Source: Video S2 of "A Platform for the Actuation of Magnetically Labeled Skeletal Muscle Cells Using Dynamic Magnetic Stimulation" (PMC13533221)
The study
The authors build a Helmholtz coil device giving an alternating magnetic field (about 2.9 mT, 50 Hz) and attach magnetic chitosan microspheres (mean diameter 13.6 µm, RGD-coated to bind integrins) to mouse C2C12 myoblasts. They test how the field, with or without microspheres, affects the cells as they differentiate into muscle fibres (myotubes).

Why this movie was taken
To look at live C2C12 cultures after 4 days in differentiation medium under four conditions: not stimulated or stimulated 10 min/day, each with unlabeled cells or cells labeled at one microsphere per cell (1:1). Stimulated samples were filmed immediately after stimulation. Brightfield, 10× objective, no fluorescent markers. The movie is edited: a condition can fill the frame under a printed title, and later frames show a four-panel layout in which panels may be black. Arrows are added by the authors. The exact panel order is not stated. Scale bar 200 µm; no clock is printed, and the frame interval is not given.

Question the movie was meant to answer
Do the myotubes show any movement of their own in each of the four conditions, and does it look different between them?

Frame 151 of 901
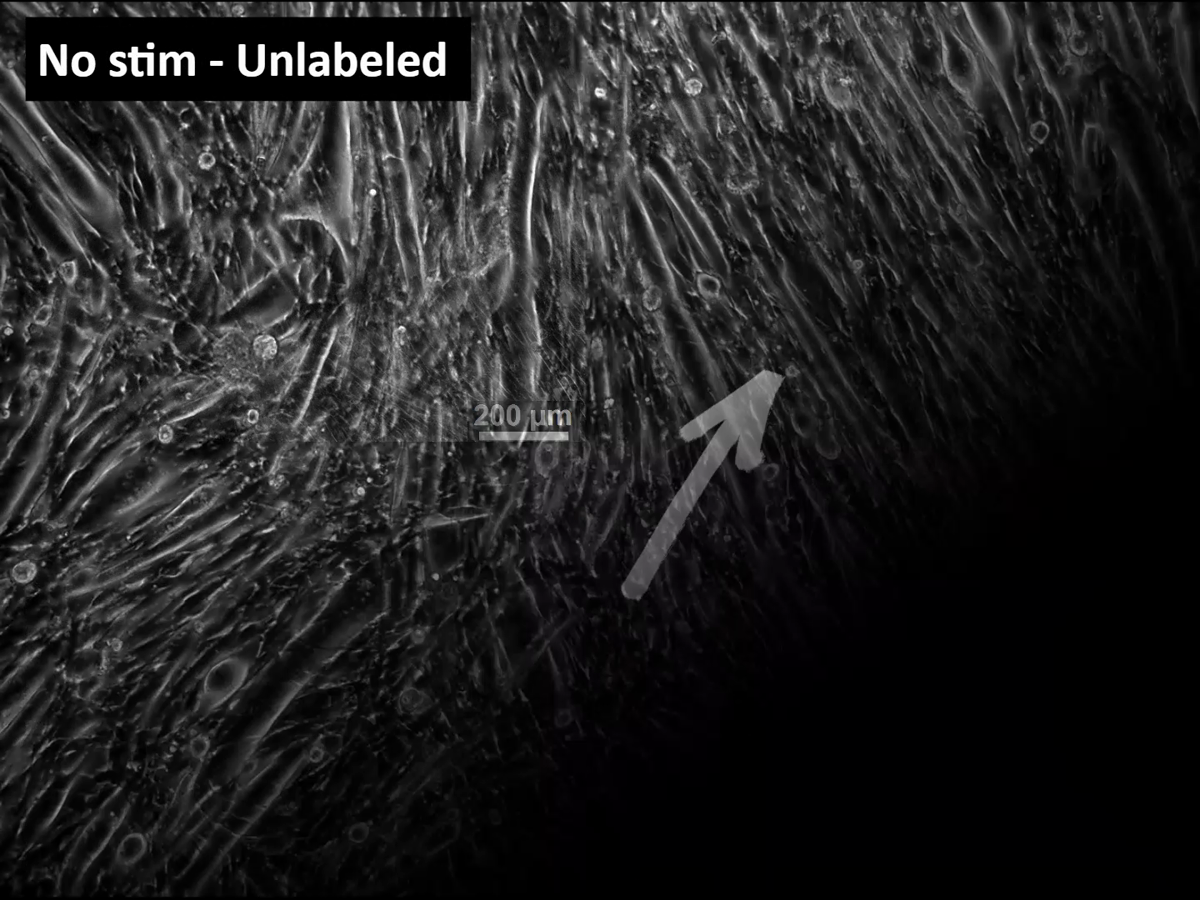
These C2C12 myoblasts have had four days of low-mitogen differentiation medium, and the culture is now a dense layer in which long, thick myotubes lie among thinner, spindle-shaped cells that are probably unfused. From other work, myoblasts leave the cell cycle, align, and fuse into multinucleated myotubes, which then build sarcomeres and the membrane systems that couple voltage to calcium release. Once these connect, a myotube can fire spontaneously: calcium leaves the sarcoplasmic reticulum, binds troponin, and lets myosin pull on actin, so the cell twitches without a nerve.

This unlabeled, unstimulated culture gives the baseline for that intrinsic activity. The other conditions ask whether the field, or microspheres held by integrins and pulled by it, changes how the myotubes move.

Neighbouring cells share an orientation within domains, and the axis turns from one domain to the next, as crowded spindle cells typically do; this alignment favours end-to-end fusion. The scattered round, bright-rimmed bodies are probably loosely attached or dying cells, since no microspheres were added here. The dark corner looks like an editing transition or uneven light, not bare substrate. The authors' arrow picks out a region among aligned myotubes, but one frame cannot show whether anything there contracts.

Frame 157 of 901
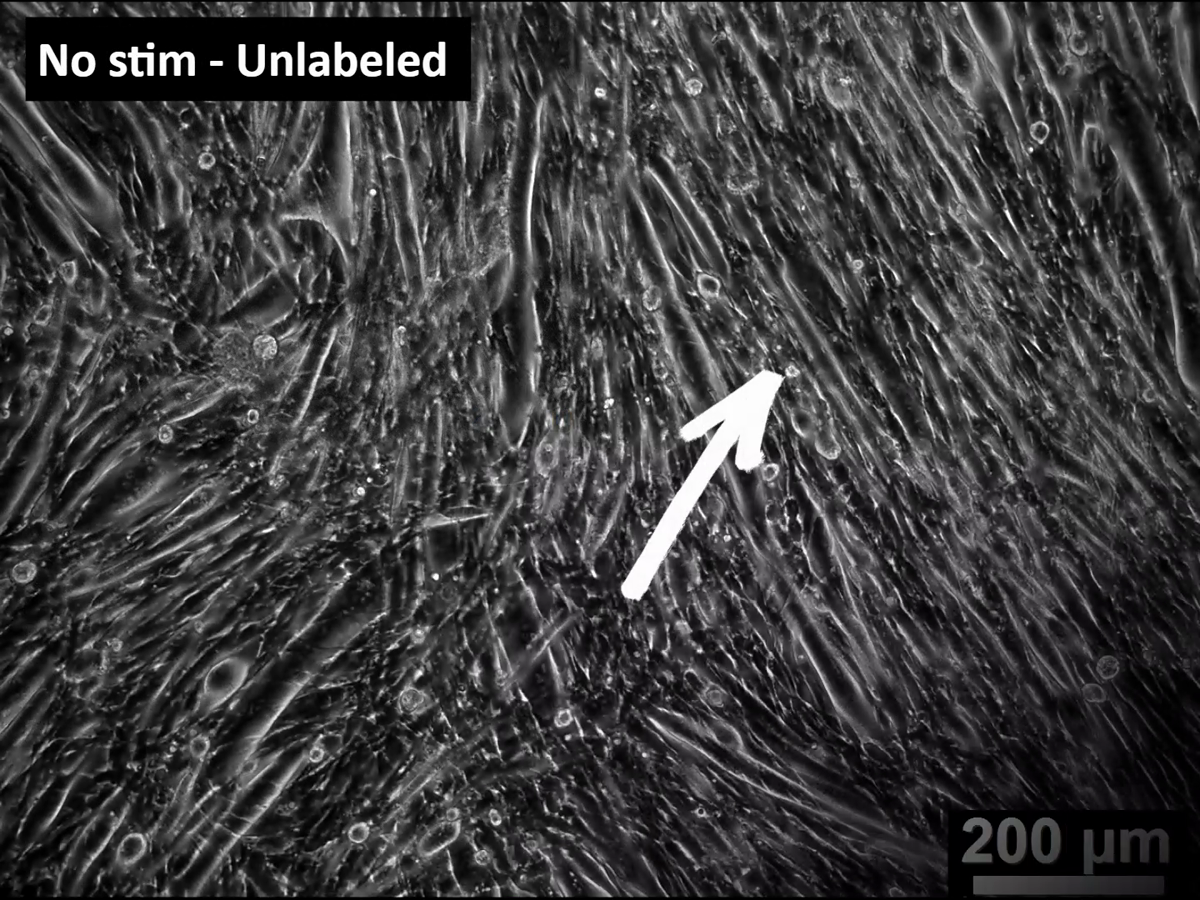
A myotube at the arrow gives one small twitch as the picture brightens. From about frame 155 the tissue along the tube is drawn toward the arrow from both ends, by roughly 1 µm on one side and 0.6 µm on the other, while the layer a few hundred micrometres away stays still. Pull from both ends toward a middle is what sarcomeres shortening along one tube would produce, and no nerve is present, so the drive is probably the tube's own calcium release. Most other tubes show no movement of their own, perhaps because their sarcomeres or calcium-release machinery are less mature.

The dark corner was indeed an editing transition, and the layer continues through it. Thick myotubes there run nearly parallel to their neighbours, and one ends in a broad, blunt tip among thinner cells. Such tips are probably where the tube grips the substrate and where further myoblasts could fuse. By the scale bar now appearing, the larger myotubes reach roughly 300 µm or more, far longer than a single myoblast, which supports fusion, although nuclei cannot be counted here. Their close packing also means that a twitch in one could passively drag its neighbours.

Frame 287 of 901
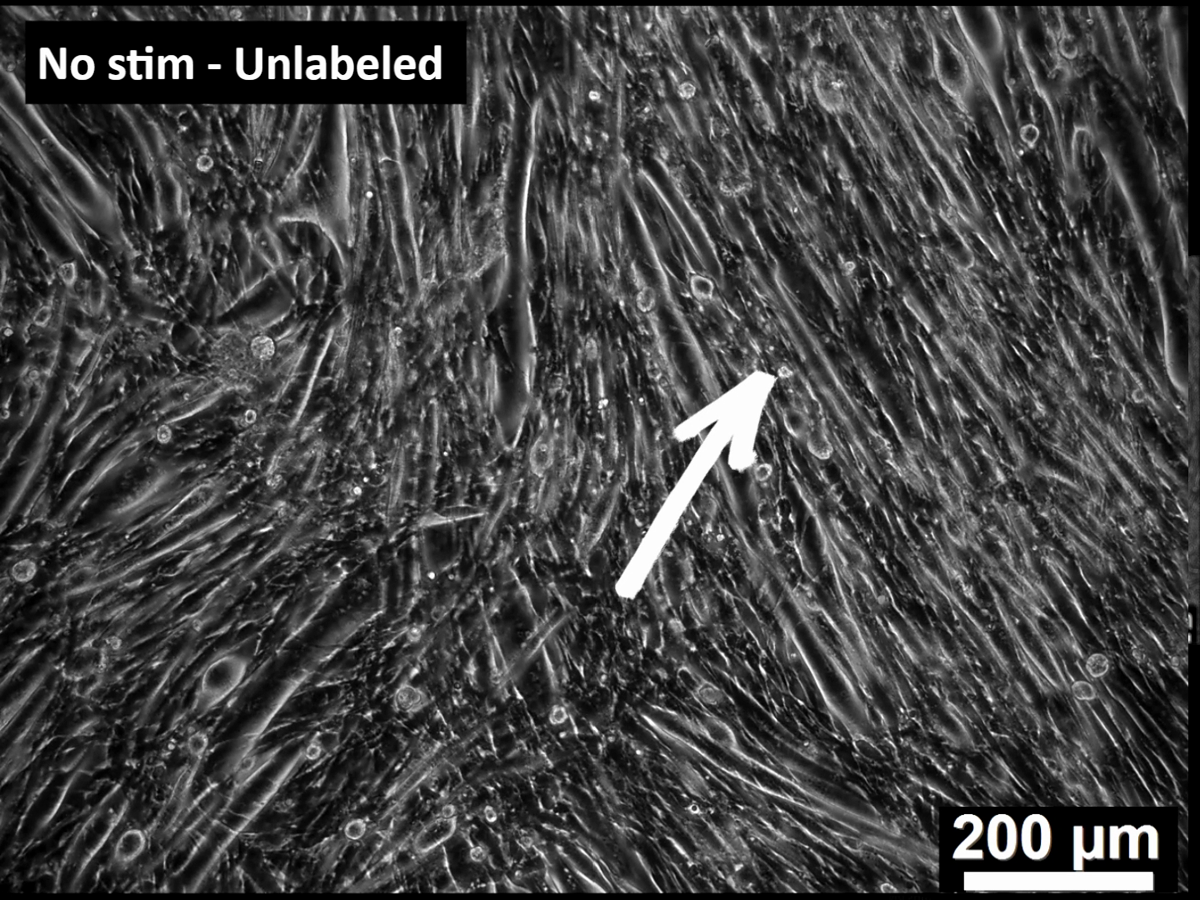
One line of myotube tissue at the arrow beats rhythmically in the unstimulated, unlabeled culture. Seven twitches follow one another about every 17 frames, and each draws tissue above and below the arrow together by about 2 µm over nearly 500 µm, a shortening of only about 0.4%. Each twitch rises within a few frames and relaxes more slowly, the order expected if calcium is released quickly, lets myosin pull, and is then pumped back more gradually into the sarcoplasmic reticulum. The two ends peak together, so this is probably one long tube or two joined end to end. At the end, the whole culture shifts inward together with the title and arrow, which is the picture being shrunk in editing.

The activity is local: less than about 1% of the layer moves by more than half a micrometre, and tubes elsewhere keep their length. In other work, C2C12 myotubes under standard conditions seldom contract strongly on their own, which is linked to poor sarcomere assembly (PMC4650824), so one active line among many quiet tubes is plausible at day four. The neighbours barely follow, which suggests that the active tube is weak, firmly anchored, or poorly coupled to them.

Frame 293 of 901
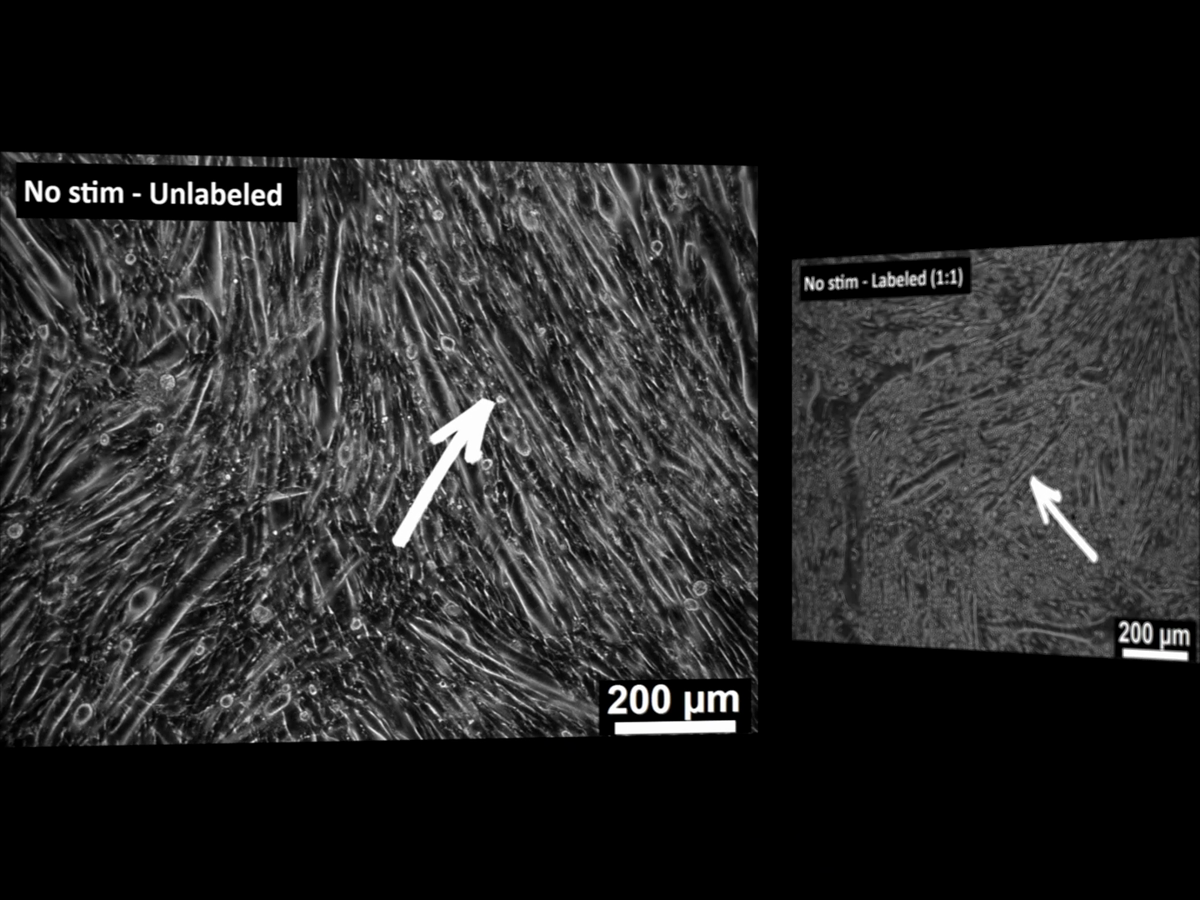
Whether the tube at the arrow keeps beating cannot be judged while editing shrinks and tilts the unstimulated, unlabeled culture, because a twitch of about a micrometre would be lost in the picture's own movement.

The unstimulated culture labeled 1:1 now comes into view, and its cells have also formed a dense layer with elongated, locally aligned tubes, some near the authors' arrow. Carrying microspheres has therefore not prevented alignment, and probably not fusion. Many small round bodies pepper this layer, about the size expected for 13.6 µm microspheres, though rounded cells could look similar at this scale. A curved, darker band borders part of the layer, perhaps where cells are sparse or where the sheet has pulled back under its own actomyosin tension; one view cannot tell which.

Without the field, the microspheres should act mainly as passive, integrin-bound cargo, so this culture controls for labeling itself. Whether its myotubes twitch cannot be judged while the panel swings into place.

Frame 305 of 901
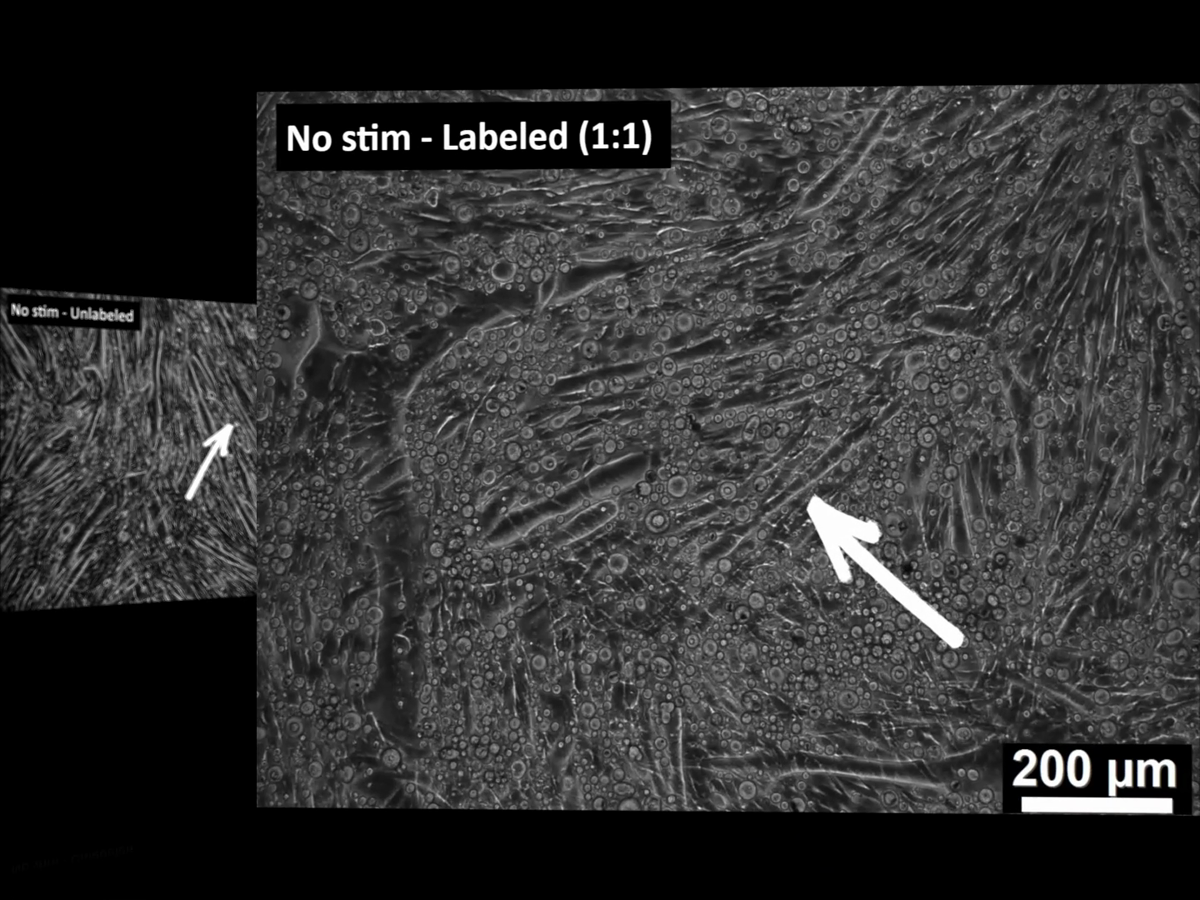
The myoblasts labeled 1:1 have formed thick myotubes despite their cargo. Left of the arrow, one broad tube is roughly 250 µm long, probably the product of several fusions, and elsewhere slender cells fan out from a shared focus, so local alignment is also preserved.

Most of the round bodies now look like microspheres: they are smooth, ringed, varied in diameter and far more abundant than in the unlabeled culture, though some rounded cells may be among them. They crowd around the thick tubes and are sparser on them. Fusion and growth of the tubes may have pushed them aside, or heavily loaded cells may have fused less.

The curved dark band, earlier read as sparse cells or a pulled-back sheet, has a smooth surface, a sharp edge and tapering branches, so it could instead be a very wide, flattened myotube; a gap remains possible.

No contraction can be made out in either culture while editing moves the panels.

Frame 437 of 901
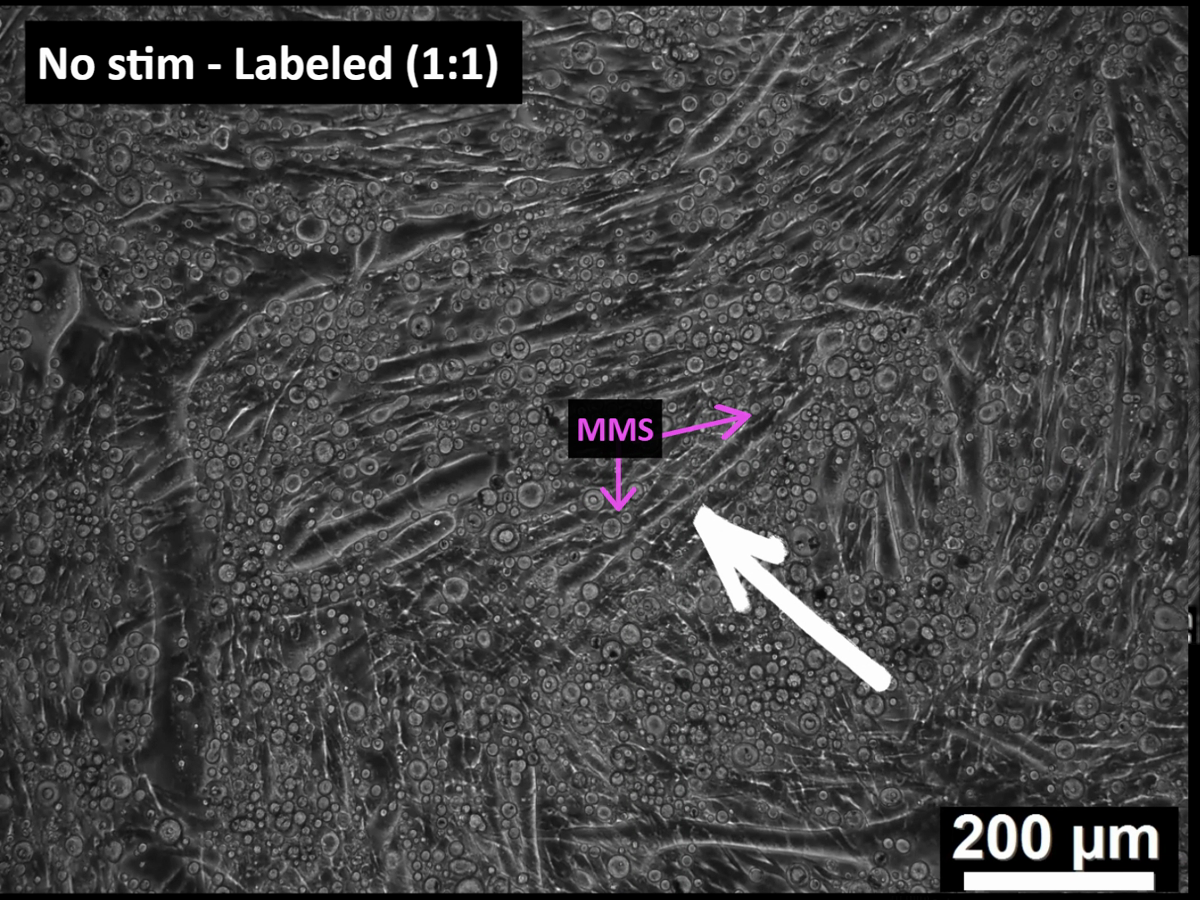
The unstimulated, labeled myotubes at the arrow beat rhythmically. Once the culture fills the view, they twitch about every 15 frames, and in each beat tissue toward the two ends is drawn inward by about 1.5 µm and 0.7 µm. That is roughly 2 µm of shortening over 310 µm, or about 0.7%. Both ends peak within two frames of each other, as expected when a single tube, or tubes fused or tightly coupled side by side, fires along its whole length. The pull comes on within a few frames and fades more slowly, again fitting fast calcium release and slower reuptake.

The authors' MMS label confirms that round bodies beside these tubes are magnetic microspheres, as suspected. Spheres lying along the beating tubes ride with them while those farther away stay still, so the cargo near the tubes is mechanically carried, whether bound by integrins or simply held between cells.

The beat involves only about 1% of the layer, much as in the unlabeled culture, and the broad tube nearby keeps its outline. Microsphere cargo without the field has therefore neither abolished spontaneous contraction nor visibly spread it. The curved dark band neither widens nor retracts, so its identity remains open.

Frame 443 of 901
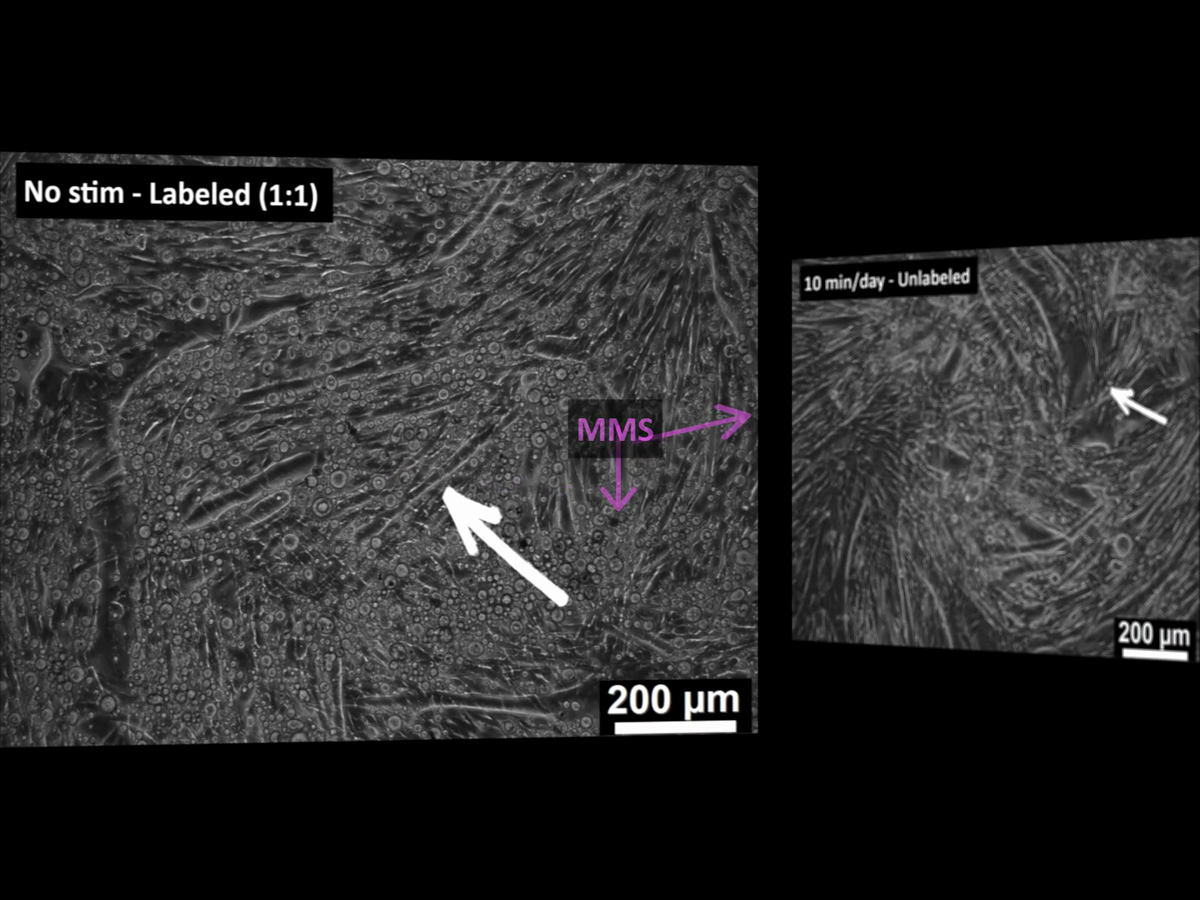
The unstimulated, labeled tubes at the arrow cannot be followed from beat to beat while editing shrinks and tilts the picture, so whether they keep beating is lost for now.

The unlabeled culture stimulated 10 min/day now comes into view. Its cells have also formed a dense, aligned layer, with slender cells streaming together on one side and longer, curved tubes, probably myotubes, sweeping around the rest. Daily field exposure has therefore not prevented alignment, and probably not fusion. The layer lacks the crowd of small spheres, as expected without labeling.

This condition isolates the field itself. Without microspheres there is almost nothing magnetic to pull on, and a field of about 2.9 mT at 50 Hz should induce only very weak electric fields, probably far below those used to pace muscle. Any effect would more likely come through altered calcium handling or maturation; in another study, 50 Hz fields up to 1 mT sped C2C12 differentiation and raised the gap-junction protein connexin 43 (PMC5457768). Because filming followed stimulation, movement would be an after-effect or spontaneous twitching; none can be judged yet.

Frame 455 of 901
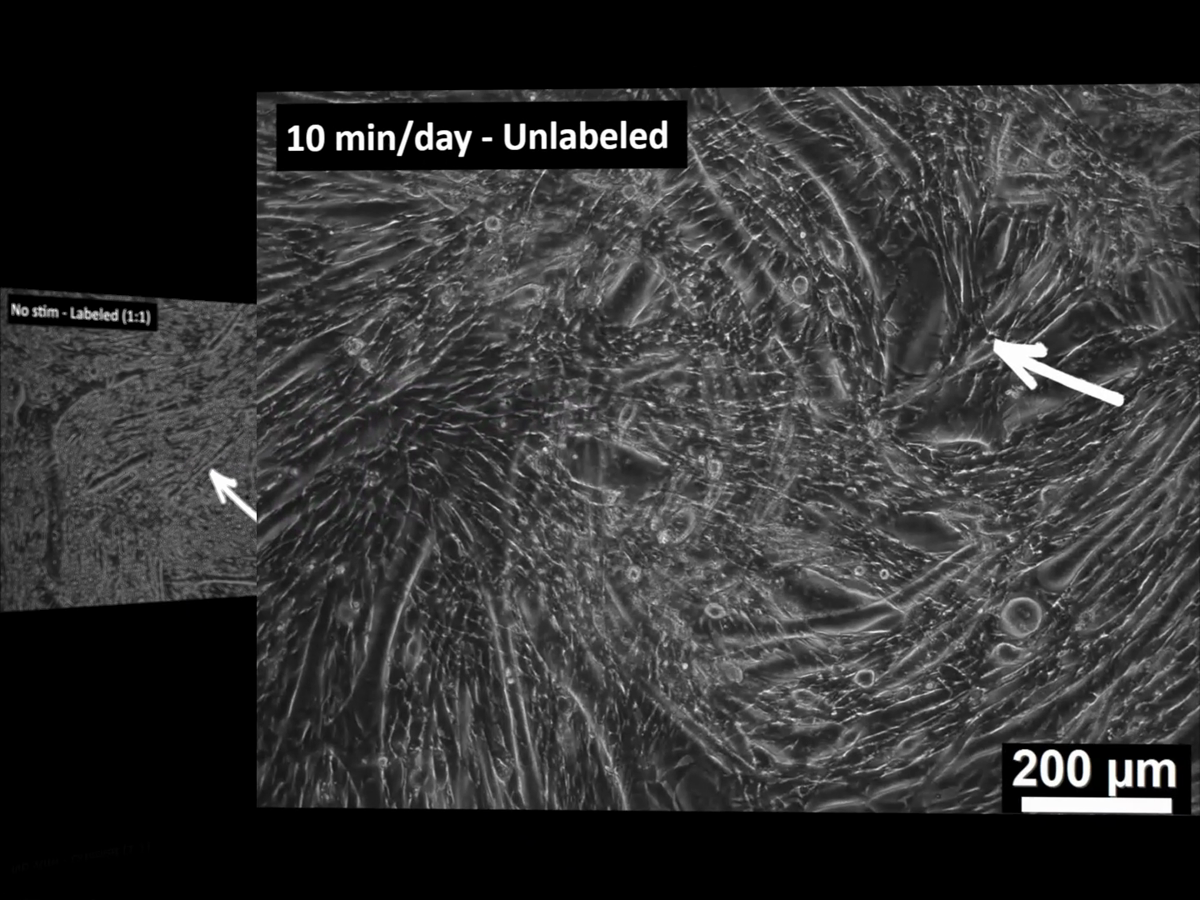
The field-exposed, unlabeled cells have clearly formed myotubes, which supports the earlier guess that daily stimulation did not block fusion. One thick tube, roughly 230 µm long, runs away from a focus where slender cells fan out, and longer tubes curve around a swirl in the middle of the layer. In other C2C12 cultures, such breaks in alignment concentrate the cells' own contractile stress and can favour differentiation, which may be happening here.

Beside the arrow, slender cells converge on broad, smooth areas with sharp, curved edges. These resemble the dark band in the labeled culture and are either wide, flattened myotubes or gaps. Finding them without microspheres suggests that labeling is not needed to produce them. A ringed body about 50 µm across is far too large for a typical microsphere and is probably a swollen or detaching cell.

The tubes and round bodies keep their relative places as editing enlarges the panel, so no contraction can be identified yet.

